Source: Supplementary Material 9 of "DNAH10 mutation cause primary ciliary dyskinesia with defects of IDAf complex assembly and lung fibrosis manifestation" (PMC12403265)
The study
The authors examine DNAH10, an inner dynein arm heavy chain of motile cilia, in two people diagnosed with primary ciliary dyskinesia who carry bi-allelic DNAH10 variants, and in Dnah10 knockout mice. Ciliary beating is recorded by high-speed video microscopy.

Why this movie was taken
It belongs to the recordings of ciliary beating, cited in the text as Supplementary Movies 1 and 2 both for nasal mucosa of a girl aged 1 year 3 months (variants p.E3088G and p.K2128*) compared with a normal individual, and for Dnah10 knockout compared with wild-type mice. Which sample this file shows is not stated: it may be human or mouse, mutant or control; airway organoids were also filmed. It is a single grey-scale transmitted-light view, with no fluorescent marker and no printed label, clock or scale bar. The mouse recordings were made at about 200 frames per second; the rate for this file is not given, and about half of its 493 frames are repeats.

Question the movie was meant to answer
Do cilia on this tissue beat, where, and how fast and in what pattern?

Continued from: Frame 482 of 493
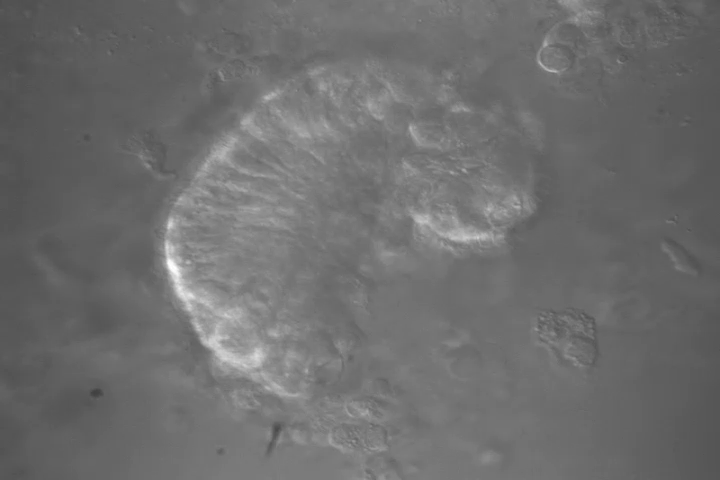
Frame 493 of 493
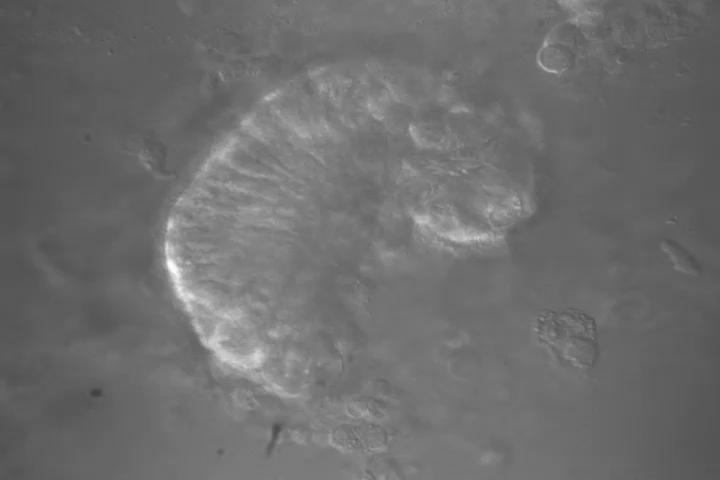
The epithelium ends the recording as it began, with no ciliary stroke I can follow. The fringe keeps its outline along the convex apical rim and at the hooked end, the granule beneath the rim stays beside the same membrane, and the columnar cells hold their places. Over the recording the tissue and free cells have crept together by less than a tenth of the hooked-end fringe's width, which is drift of the preparation rather than ciliary thrust. This interval adds 30–55 ms at an assumed 200 images per second.

The streaks on the detached cell blur in the last image, as the other free cells and the lateral borders do. That is image encoding; the probable tuft still points the same way, but a very small flicker in it cannot be excluded.

If the fringe is ciliary, the film fits immotile cilia or a bend too shallow to resolve, because a sway of more than roughly a tenth of the fringe's width should have been noticeable. Poor conversion of doublet sliding into bending after inner-arm loss could explain either, but so could a broader motor defect, ATP depletion or damage. Without the genotype, recording rate or a control within the film, the cause stays open.

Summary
This scrap of epithelium, probably airway lining, is curled so that its apical face lies outward. Columnar cells stand side by side beneath a bright apical rim, and a hazy fringe outside it is probably cilia, though none is resolved singly; at the hooked end it carries faint streaks at right angles to the edge, as cilia would. In motile cilia generally, dyneins slide microtubule doublets using ATP; outer arms mainly set frequency and power, while inner arms, including DNAH10's, shape the bend.

From frame 1 to 493, the fringe along the convex rim and at the hooked end kept its outline, with no sweep or travelling wave. It changed no more than the still cell interiors did. Tissue and free cells shared a slow creep of less than a tenth of the hooked-end fringe's width, and brief smaller jolts (near frames 119, 205 and 314), which are vibration. Nothing showed directed flow. If images came near 200 per second, this spans 1.2–2.5 s, depending on whether the near-repeated frames are true repeats or a still scene left unrefreshed: at least 12 cycles at 10–15 Hz. Changes in fine texture affected tissue, free cells and fluid together, so they are image encoding.

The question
For the visible rim, the movie gives a largely negative answer. I saw no beating anywhere along it or at the hooked end, so there is no frequency or pattern to measure. The encoding renewed the whole image every twelve frames, giving some forty snapshots, and in each the fringe lies in the same place beside its cells. A sway of more than roughly a tenth of the fringe's width should have been noticeable. Another unlabelled recording from the same study (Supplementary Material 8), compressed in the same way, does show a thick apical fringe rippling from image to image, so the method can show beating. A steady, wide beat is therefore very unlikely here, if the fringe is ciliary and in focus. Immotile cilia, a very shallow flicker or rare strokes remain possible. Stiff strokes of reduced amplitude are reported in people with isolated inner-arm defects (PMC3562218), but without a stated genotype, stillness cannot be assigned to DNAH10 loss.

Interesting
1. The scrap does not rock or turn on its own, and free cells move only with the whole field. Its cilia may produce little net thrust, or everything may be stuck to the glass. Confidence is low. Tracer beads beside the rim, with a wild-type scrap in the same chamber, would test this; added ATP after permeabilisation would separate fuel shortage from motor failure.

2. A tapered free cell beside the upper convex side carries a fan of fine streaks at its broader end (frames 122, 421 and 482) that keeps its shape throughout. It may be a detached ciliated cell with a still tuft; mucus or torn membrane could look alike. Confidence is low. Acetylated tubulin staining and uncompressed, higher-magnification video would tell.

3. The sheet is curled with its apical side outward yet keeps its columnar order. Sheets of nasal epithelium elsewhere close into spheroids with cilia outward (PMC5364668). The curl is clear, but its cause is a guess: basal contraction or tension released by sampling. Myosin inhibition during sampling, with basement membrane and junction staining, could test it.

